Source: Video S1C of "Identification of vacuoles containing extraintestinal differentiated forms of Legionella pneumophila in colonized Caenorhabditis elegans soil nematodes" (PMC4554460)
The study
The authors feed C. elegans soil nematodes live Legionella pneumophila, a bacterium that normally lives inside freshwater protozoa and was earlier seen to colonise the worm's gut lumen. They use live microscopy and electron microscopy to examine the worm's tissues and fluids.

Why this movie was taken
It is part of the live imaging of colonised worms. A wild-type (N2) nematode fed the Lp02 strain is shown 2 days postinfection, anaesthetised with levamisole on an agarose pad. It is a single-panel, greyscale differential interference contrast (DIC) view with no fluorescent marker. The gonad is labelled; the view includes the pseudocoelomic (fluid-filled body) cavity next to it. White arrows are printed on the movie to mark places of interest. Scale bar 2 µm. The frame interval is not stated and no clock is printed.

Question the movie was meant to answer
What is present in the body cavity beside the gonad at the arrowed places, what does it look like, and does anything there move?

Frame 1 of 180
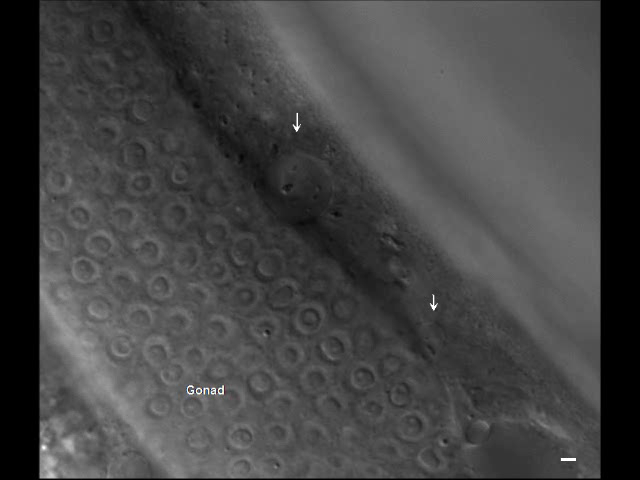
This is a stretch of a living worm where the germline lies beside the fluid-filled pseudocoelom. In C. elegans the gonad arm is a syncytium: germ nuclei line its periphery and open onto a shared cytoplasmic core, all wrapped in thin somatic sheath cells. Here the germ nuclei sit in a regular array, each a ring about 4 µm across around a smooth central disc, probably the nucleolus, so this part of the germline looks orderly two days after infection.

The pseudocoelom normally bathes the organs, carries yolk from intestine to oocytes, and houses scavenging coelomocytes. Bacteria confined to the gut lumen would have to cross the intestinal epithelium to reach it, so the experiment asks whether anything linked to Legionella lies out here.

Between gonad and body wall, the upper arrow marks a rounded body roughly 9 µm wide, with a smooth interior holding a few small dark grains; the lower arrow marks a smaller, fainter one with grains beside it. Similar grains are scattered along the same strip. The large body could be a vacuole enclosing bacteria or host material, or a coelomocyte with its inclusions. DIC shows refractive differences, not identity, and one frame cannot show whether the grains move.

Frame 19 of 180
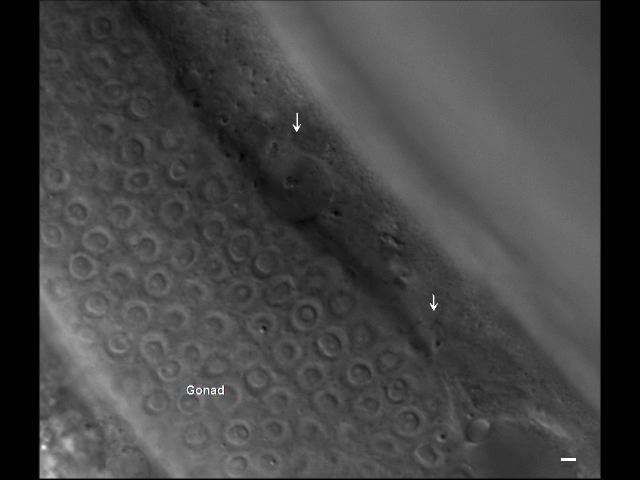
Grains inside the arrowed bodies are rearranging while their surroundings hold still, so these compartments probably have a fluid interior. In the large body, the small scattered specks change places rather than settle, and the main grain moves about 1 µm and ends as a ring-like profile, as if it turned or shifted in depth. A paler zone over the gonad-side half, probably material just above or below, draws back toward the upper rim, so some of the change there may come from what overlies it.

At the lower arrow, a short rod about 1.5 µm long turns upright and ends as a compact dot a little over 1 µm away, inside a faint round outline about 4 µm across. A rod tipping toward the line of sight would do this. Nearby grains in the strip barely move, which argues against drift or refocusing as the whole explanation.

Loose, shifting particles in a smooth interior favour a fluid-filled vacuole over a coelomocyte packed with inclusions, though they don't exclude one. Brownian motion would suffice; swimming bacteria remain possible but unproven.

The germ nuclei keep their arrangement as the gonad slides together by about half a micrometre along the body wall, probably residual movement under levamisole.

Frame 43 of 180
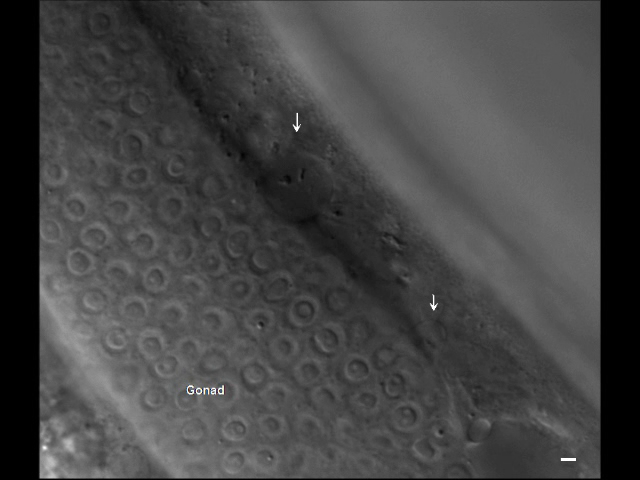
The large arrowed body is a compartment whose contents can move freely: the single ring-like grain resolves into a small cluster, then into two separate bodies about 2 µm apart, while the smooth round boundary keeps its size. Two particles that had overlapped in depth have probably come apart; division is possible, but nothing shows one cell pinching into two. One now lies as a short rod about 1.5 to 2 µm long, the other as a thicker, stubby profile. Those dimensions fit Legionella, which is a rod of about 2 µm, and strengthen the case for a vacuole holding bacteria, though host debris could look similar. The pale zone over the gonad-side half has almost gone, which leaves the bodies against a smooth interior.

At the lower arrow, the particle behaves the same way on a smaller scale. It vanishes, comes back, and reads as a small rod just over 1 µm long lying first nearly flat, then oblique, near the lower edge of the round outline. Leaving and re-entering focus while turning suits a rod loose in fluid, so both compartments now hold one.

Nearby grains in the strip stay nearly fixed, even as the gonad again slides about half a micrometre with its germ nuclei in order.

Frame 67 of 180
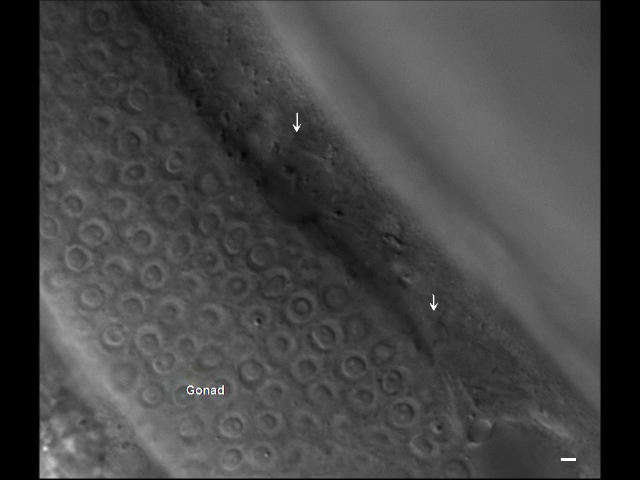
The two bodies in the large arrowed compartment turn independently while staying neighbours about 2 µm apart, centre to centre. The thinner rod swings through nearly flat and oblique to upright, with its end close to the thicker, stubby body at several moments, and then blurs into a faint upright streak just below it, as expected if rods tilt and change depth in fluid. This changing geometry weakens division as the reason for the earlier split, since two halves of one cell would be expected to keep their alignment for a while. The bodies turn within a few micrometres without crossing the compartment, so Brownian tumbling remains sufficient; directed swimming isn't evident, and their identity as Legionella is still inferred from size and shape.

At the lower arrow, the rod lies nearly flat near the lower edge of the outline with a sharp dark and light side, then fades to a pale streak and to no clear body. With the rod gone, the outline closes into an almost complete circle about 4 µm across, the best evidence so far that a rounded compartment exists there. By the end only a faint mark has returned inside it.

Grains outside the compartments stay nearly fixed, suggesting they are held in tissue or denser material. The gonad creeps roughly another 0.6 µm, its germ nuclei still in order.

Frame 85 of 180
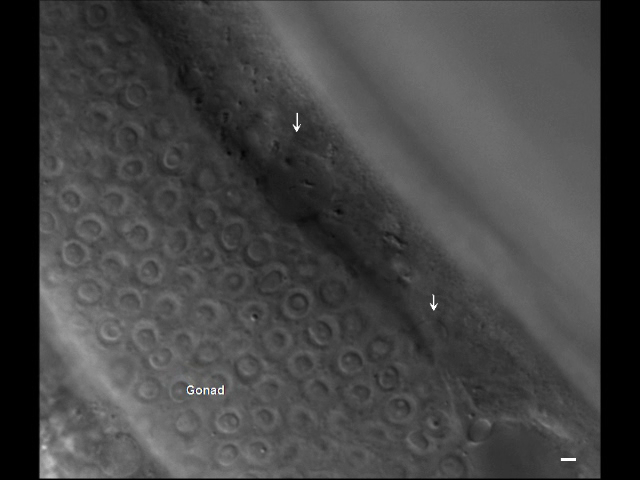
The two bodies in the large compartment have moved further apart within it, showing that they are not tethered to each other. The thin rod is sharp and oblique early in the interval, about 2 µm long and under 0.5 µm wide, and lies nearly flat by the end; the thicker body drifts toward the upper rim and ends soft and rounded, roughly 4 µm away. That is a wider excursion than before, but the bodies change tilt and contrast without a sustained run, so Brownian tumbling in fluid still suffices. The rod profile again fits Legionella in size, not proof of identity.

At the lower arrow, a small dark grain sharpens near the middle of the faint outline, then weakens again. It lies within the circle rather than beside it, so it may be the earlier rod seen at a steep tilt, still confined there.

The germ nuclei shift together by another 0.6 to 0.8 µm while the grains in the strip and the round body at the gonad's edge stay put. The germline is therefore sliding past its neighbours, rather than the whole worm moving.

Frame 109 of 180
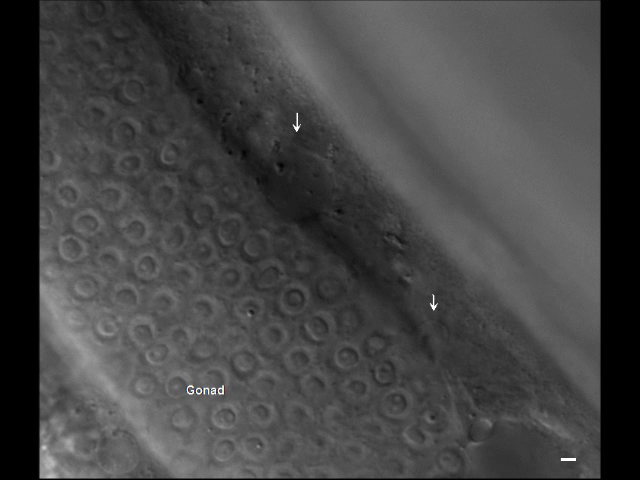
The thin rod in the large compartment swings and travels about 2 µm across the interior until it meets the thicker body near the upper rim. It rises from below, lies flat as a line about 2 to 2.5 µm long and under 0.5 µm wide, and then points at the thicker body so that the two touch end to side. Together they look like one body 3 to 4 µm long, but they were separate just before, so no long or dividing cell is needed to explain that shape. By the end the thin rod has faded to a pale smudge, probably tilted or out of focus, and the thicker body remains as a compact dark dot about 1 µm across on the gonad side. A profile this thin and straight is hard to explain as a round yolk droplet or lipid granule. Smaller specks appear and vanish around both. None of this shows a sustained run, so Brownian tumbling still fits.

The lower arrowed outline shows no clear particle for most of the interval, then a soft, blurred dark body appears on its gonad side, probably coming toward focus.

The germ nuclei slide together by another 0.7 µm or so along the gonad, in order, past grains that stay fixed.

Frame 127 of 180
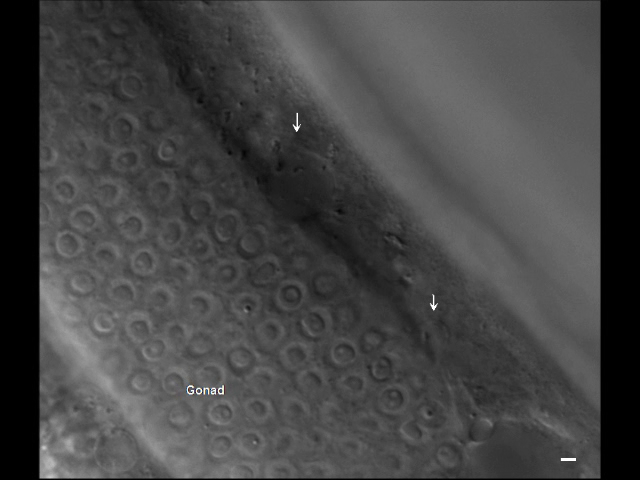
The bodies in the large compartment keep meeting and parting, and a rod comes back into focus at the lower arrow. In the large compartment, the thin rod reappears as an oblique streak, then lies flat as a slightly beaded line a little over 2 µm long, in line with the thicker gonad-side body but separated from it by a narrow gap. It ends as a short, curved profile between 1 and 2 µm long, while the thicker body has barely moved. A rod tilting out of the focal plane would shorten in this way. A third, smaller speck sits near the opposite, body-wall rim. The rod's changing length and angle, with no sustained run, again fit Brownian tumbling.

At the lower arrow, the blurred body sharpens into a slanted dark rod just over 1 µm long and then turns toward upright, with a pale edge along one side. It lies on the gonad side but within the faint circle, so it probably belongs to that compartment. Its elongated shape supports bacteria-like bodies at both sites, though not their identity as Legionella.

The germ nuclei slide another 0.7 µm or so in order past fixed grains.

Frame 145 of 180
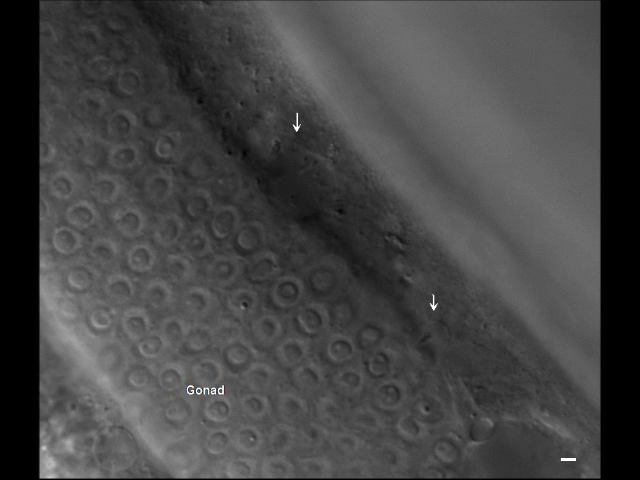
The rod at the lower arrow is now turning almost in place, which suggests it lies in fluid rather than being fixed in tissue. It darkens into an upright rod about 1.5 to 2 µm long, then swings to slant across the line of the gonad edge, while its centre shifts by less than its own length. Partway through it shows two lobes with a waist. That could be a constricting cell, two short cells in contact, or an effect of tilt and optical shading; the waist is less marked by the end, so division isn't shown. The rod stays on the gonad side within the faint round outline, so it is probably inside that compartment. Slow rotation with little travel fits Brownian tumbling better than swimming.

In the large compartment, the thicker body and the thin rod drift from about 3 to nearly 4 µm apart. The thicker one then blurs almost away, and the rod thins to a faint oblique line near the upper rim, while a small speck closer to the body wall stays visible. Grains just outside stay sharp, so the bodies probably sank or tilted out of the focal plane; lysis isn't needed to explain the loss.

The germ nuclei slide, in order, another 0.6 to 0.8 µm past the fixed grains.

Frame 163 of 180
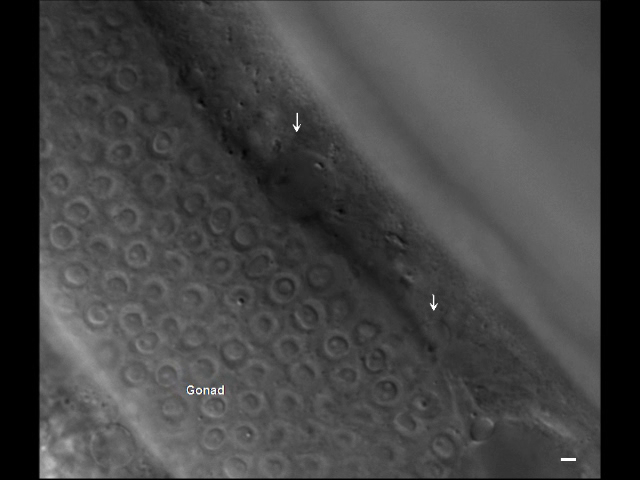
The large compartment still holds the bodies that had faded from view, so their earlier loss was most likely a change of depth or tilt rather than lysis. The thicker body returns to focus on the gonad side as a compact dark dot about 1 µm across, within a micrometre or so of where it had blurred, stays almost in place, then weakens. The thin rod remains a faint oblique line pointing toward the body-wall end of the upper rim. By the end, a short body about 1 µm long with a bright centre shows inside that rim, about 5 µm from the dot. It may be the thin rod, now tilted, or one of the small specks already near the rim, but not the thicker body, which is still faintly visible on the gonad side. Nothing requires swimming.

At the lower arrow, the rod fades, a broader blurred body shows lower down, and then a compact dark dot sits at the lower edge of the outline, about 1.5 µm from where the rod was. The intermediate position makes it plausible that this is the same rod moving and tilting, though the views are too far apart to be sure.

The germ nuclei slide another 0.7 to 0.8 µm in order. A dark granule beside one nucleus travels with them, as expected for something held within the germline rather than loose in fluid.

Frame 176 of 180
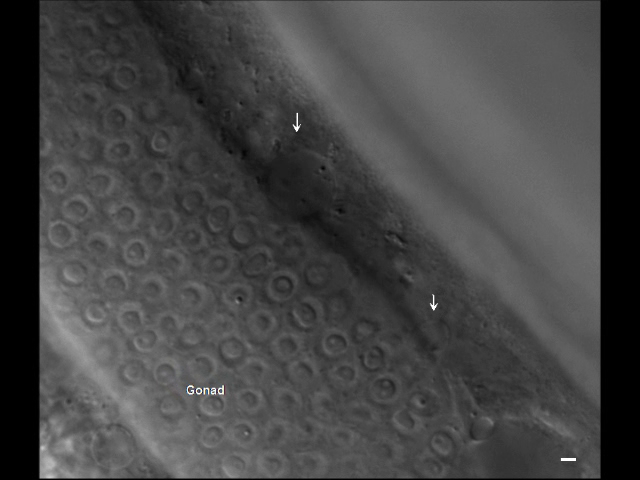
The large compartment keeps its contents loose, although one body now stays close to its edge. The short body at the body-wall rim turns from a bright-centred profile into a compact dark dot while moving by less than 1 µm. It may be a rod tipping end-on while resting against, or loosely attached to, the boundary, but such small steps are also usual for the free bodies, so attachment is only a guess. Because it stays so close to the rim, its place inside the compartment is less certain; it could lie just outside. Nearby grains keep their contrast, so a general refocus doesn't explain the change.

Faint marks toward the gonad side rearrange midway and then fade, as expected of bodies tumbling through depth. At the lower arrow, the dark dot broadens and ends smaller and weaker, still at the lower edge of the round outline. Both compartments therefore keep their place and their particles to the end, and none makes a sustained run.

The germ nuclei creep another 0.3 µm or so, still in order, past fixed grains. Nothing here suggests rupture or lysis, and Legionella identity still needs evidence beyond DIC.

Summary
The germline borders a strip of body cavity and body-wall tissue in which two rounded compartments appear to hold fluid and loose particles. The larger is about 9 µm wide, the smaller about 4 µm; both keep their place. In the larger, one grain resolves by frame 43 into a thicker, stubby body and a thin rod. They turn about 2 µm apart through frame 67, lie about 4 µm apart at frame 85, touch just before frame 109, and part again. The thicker body blurs at frame 145 and returns by frame 163; a short body near the opposite rim is still there at frame 176. In the smaller, a short rod is present from the first frame, turns and fades in and out through frame 85, returns after frame 109, and turns almost in place by frame 145. Grains elsewhere in the strip barely move. Meanwhile, the germ nuclei slide together by 5 to 6 µm, in order. Time is given in frames because the interval is unknown.

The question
The movie answers partly. The upper arrow marks a smooth, rounded, vacuole-like compartment with small dark bodies, at least one clearly a rod about 2 µm long and 0.5 µm wide; smaller specks move around them. The lower arrow marks a smaller, fainter outline with a similar short rod inside it. They do move: frames 19, 43, 67, 85 and 109 show this in the large compartment, and frames 19, 43 and 145 at the lower arrow. The motion is turning and steps of up to about 1.5 µm, which Brownian tumbling would explain. Swimming isn't shown, but it isn't excluded: the file holds only about thirty distinct views, each repeated for six frames, so fast motion between them is lost. The authors' caption for the series describes vacuoles containing rod-shaped bacteria in the pseudocoelomic cavity, and the shapes here agree. Unlabelled DIC cannot establish identity, viability, an enclosing membrane, or whether the compartments float in cavity fluid or lie inside a cell.

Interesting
First, the germline slides 5 to 6 µm along its edge past nearly stationary grains and compartments, in uneven steps but always the same way. The granular tissue on its other flank, probably intestine, also stays put, so the gonad moves alone. Residual gonad or body muscle activity could drive this; a back-and-forth contraction is not seen, and infection need not be involved. I'm confident of the sliding, not its cause. Uninfected worms and a labelled sheath would test it.

Second, particles turn freely inside the compartments while grains just outside stay put, so the interiors are probably less viscous. Each could be a vacuole or part of a coelomocyte, a scavenger cell of 10 to 15 µm attached to the body wall muscle [PMC10298762]. Yolk also gathers in the pseudocoelom of young adults as droplets, mostly under 5 µm [PMC9649609], so the smaller outline alone could be one; the tumbling rods are harder to explain that way. I'm moderately sure of the fluid interior, unsure of the host structure. Coelomocyte, yolk and membrane reporters, with fluorescent Legionella and tracking at a known frame rate, would separate these.

Third, the rod at the lower arrow looks two-lobed between frames 127 and 145. It could be a constricting cell, two short cells in contact, or tilt and shading. Confidence is low. Fast z-stacks with a bacterial membrane or division marker would decide, and could show whether the body near the rim at frame 176 is attached.

